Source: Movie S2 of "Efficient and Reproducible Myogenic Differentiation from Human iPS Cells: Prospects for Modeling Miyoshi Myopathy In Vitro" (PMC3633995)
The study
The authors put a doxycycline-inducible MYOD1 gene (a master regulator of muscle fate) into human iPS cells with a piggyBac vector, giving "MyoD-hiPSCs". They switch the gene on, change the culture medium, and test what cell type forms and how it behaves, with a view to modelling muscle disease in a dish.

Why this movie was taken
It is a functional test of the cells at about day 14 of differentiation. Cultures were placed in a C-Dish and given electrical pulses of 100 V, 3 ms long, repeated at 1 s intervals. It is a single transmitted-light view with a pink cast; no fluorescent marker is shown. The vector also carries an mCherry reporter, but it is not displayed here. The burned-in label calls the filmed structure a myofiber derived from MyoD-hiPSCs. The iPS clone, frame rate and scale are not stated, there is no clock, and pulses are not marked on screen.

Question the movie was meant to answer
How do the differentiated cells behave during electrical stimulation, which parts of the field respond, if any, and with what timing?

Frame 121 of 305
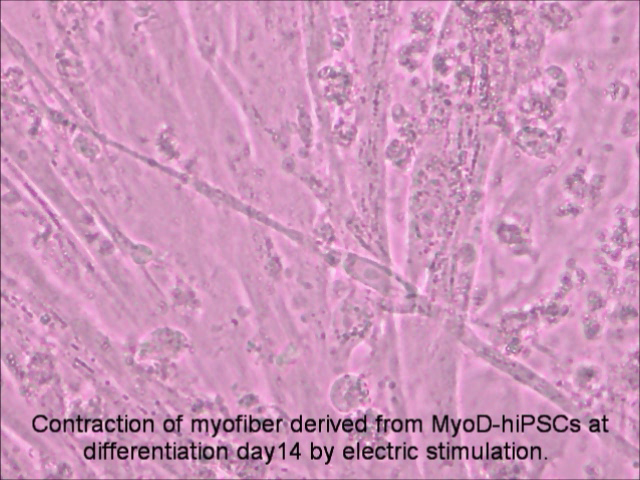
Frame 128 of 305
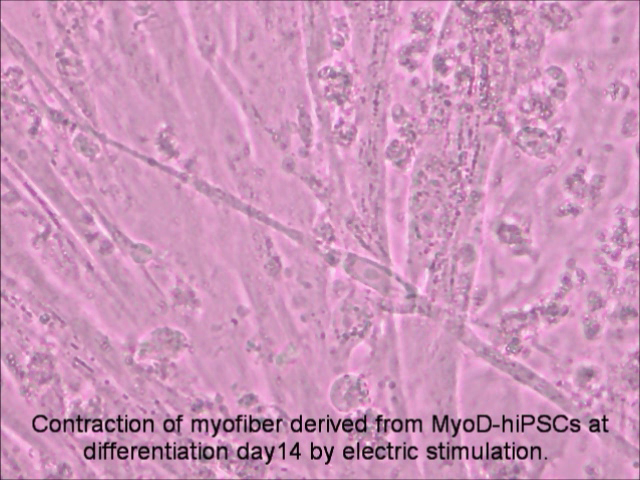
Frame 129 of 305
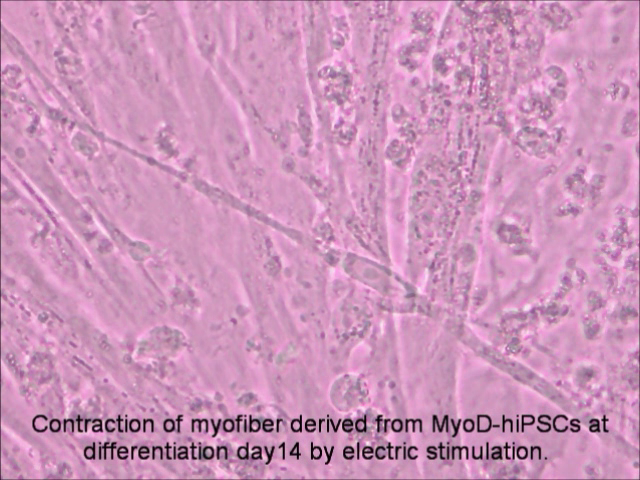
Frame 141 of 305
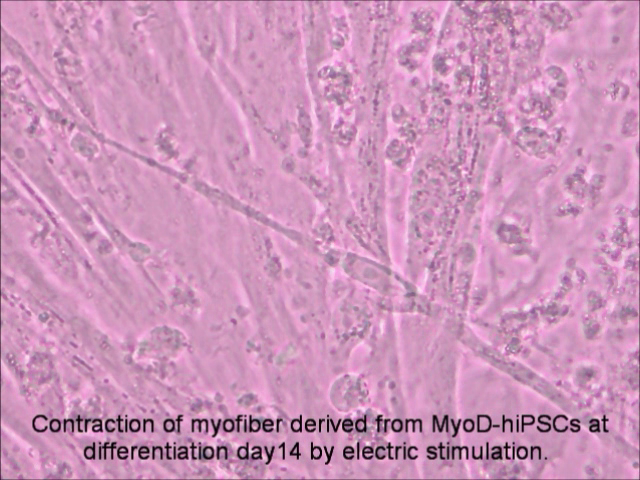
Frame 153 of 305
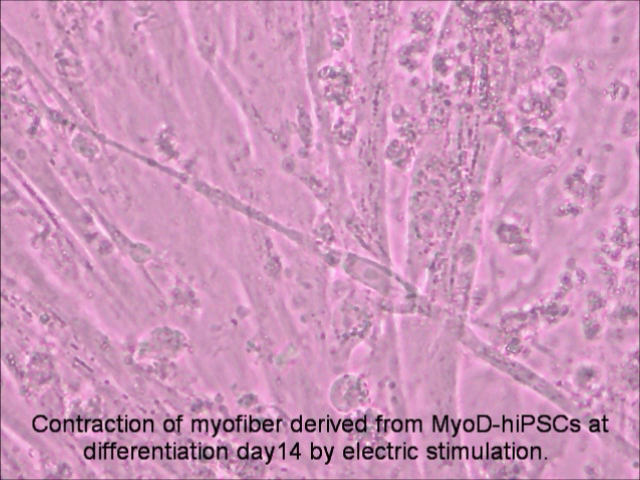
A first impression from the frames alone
One large, late, slow contraction on the spindle side, beginning well after the twitch onset it rides on. Seen: the crossing cells start their fifth twitch at frame 121. The spindle cells move a little at 121 and 125, then jump at 129, about four times further than in any other event. By then the crossing cells are already relaxing. The spindle side peaks near frame 134 and is back at its starting position by about 180. Established: in skeletal muscle, the delay from pulse to force is milliseconds to tens of milliseconds. Inference: a lag of about two image refreshes (roughly 0.13-0.4 s if playback is 30 frames/s) is hard to fit to direct excitation by the 3 ms pulse. Candidates are a spontaneous contraction, a slow calcium wave, delayed calcium release, or activation by stretch from the flat-sheet pull that came just before it. The notes treated it mainly as occasional recruitment, and the late start weakens that reading. There is only one such event.

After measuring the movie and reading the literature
One large late muscle contraction during regular pacing
While one group of lab-grown human muscle cells twitched with every once-a-second beat, tissue on the other side of the view was pulled hard on only one of ten beats, mostly after that beat's twitch was already fading, and took well over a second to return.

What cannot be tested comes first: pulses are not marked, no pulse-free period was filmed, there is no calcium signal, and the event happens once. Its cause is therefore open.

The event itself is real. Motion separates into three parts. The crossing cells (A) move on all 11 beats, 30 frames apart, matching one pulse per second at 30 frames per second. The upper-left sheet and the long arm (B) are pulled upward on 5 of 10 assessable beats, one or two image refreshes later. The left, spindle side (C) is pulled strongly up and left on 1 of 10.

C is near baseline at frame 121, about a tenth of its size at 125, 80% complete at 129, maximal at 133-137 and gone by about 180. A is half relaxed at 129. Nine tracked patches move a median 3.5 px on this beat and at most 0.61 px on every other. Debris beyond the crossing hardly moves, and the right side keeps its usual time course, so dropped frames did not create the delay. The main jump trails A's start by roughly 0.13-0.4 s.

Several measurements limit the 'late and separate' reading. At frame 125 three of nine patches, along the spindle, already move more than on other beats, so C may start one refresh sooner than the jump, although this tracker is coarse. The bottom-left corner makes smaller movements on other beats, including one without the sheet. And B is also late on five beats, so lateness alone is not unusual; size, direction, slow return and rarity are.

Displacement is similar from the image edge to the spindle tip, so the visible cells may be carried by a contraction out of view; that they contract themselves is inferred. Stretch alone is unlikely: four equal sheet pulls produced no C. A slow calcium wave across the visible strip does not fit, as all bands rise in the same refresh.

The best guess is a spontaneous contraction that happened to follow a pulse (about 40%); a triggered response through neighbours (27%) or a slow evoked twitch (15%) remain possible. Spontaneous contraction is documented in iPSC-derived myotubes. The nearest paper opened, PMC7712960, already separates induced from spontaneous contractions; only this single timed example is new.

The source paper says only that myotubes contract coincident with pulses; Figures 3, 4 and 5 show no contraction data.

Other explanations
1. TRIGGERED LATE RESPONSE through a neighbouring myotube or near-threshold excitation: about 27%. For: B gives late, all-or-none, beat-locked responses on 5 of 10 beats; the bottom-left responds on beats 1, 3, 7, 9. Against: B fired 4 other times with no C; reported conduction of 150-200 cm/s is too fast for a lag over 0.1 s across one field.

2. ORDINARY EVOKED TWITCH with a slow rise or slack to take up: about 15% (raised after). For: some early movement at 125. Against: no such movement on the other 9 assessable beats.

3. STRETCH ACTIVATION by the sheet's pull: about 8%. For: order A, B, C. Against: equal pulls on beats 1, 3, 7, 10 produced none (0 of 4).

4. SLOW CALCIUM WAVE or late store release: about 7%. A slow wave across the visible strip does not fit, since all bands y 0-392 reach 75-87% at the same refresh. An off-screen wave is untested.

5. DISH MOVEMENT, FOCUS, SPLICE, CODEC: about 3%. Against: still debris and text, normal right-side timing, smooth decay.

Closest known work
NEAREST: PMC7712960 (opened, passages): iPSC myotubes contract spontaneously; contractions in sync with pulses are counted as induced, 'different from spontaneous contractions'. Same: both kinds of contraction in paced iPSC myotubes. Left as new: only one measured example of a large, late, slow event during 1 Hz pacing, cause unknown.
PMC5760720 (opened, passages): hPSC myotubes, spontaneous contraction and 1 Hz following.
PMC4672046 (opened, passages): spontaneous contraction; no comparable pacing in the passages.
PMC3534077 (opened, passages): C2C12, 50 V, 1 Hz, 3 ms; most contract in sync, a few spontaneously before stimulation.
PMC5095645 (opened, passages): rat myotubes, spontaneous bursts, apparent coupling and propagation failure; electrical, not motion.
PMC8534131 (opened): MYOD1 iPSC myotubes, C-Dish, 1 Hz, 15 frames/s; amplitude and percentage, no latency in the parts read.
PMC4642533 (opened, passages): similar tet-MyoD system, twitch-synchronised calcium.
PMC4545874 (opened, passages): human myotubes, calcium responses in about half, no contraction.

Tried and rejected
Second C event by regression over all frames: none in 9 other assessable beats, and none by template matching of nine patches. Codec or refresh artefact: larger whole-frame changes at 121 and 241, but text and debris displacement stays near zero. Missing time: right-side clock normal. Spatial wave: bands reach 75-87% at 129 and 6-14% at 125; a slight lead at the top is within error. My earlier claim that the steps at 121 and 125 are just the usual pulls is withdrawn for 125: some patches exceed other beats. My earlier count of 11 beats for B and C is corrected to 10. One tracker failed on a software version. Other movies are not stimulation tests. Searches found no match.

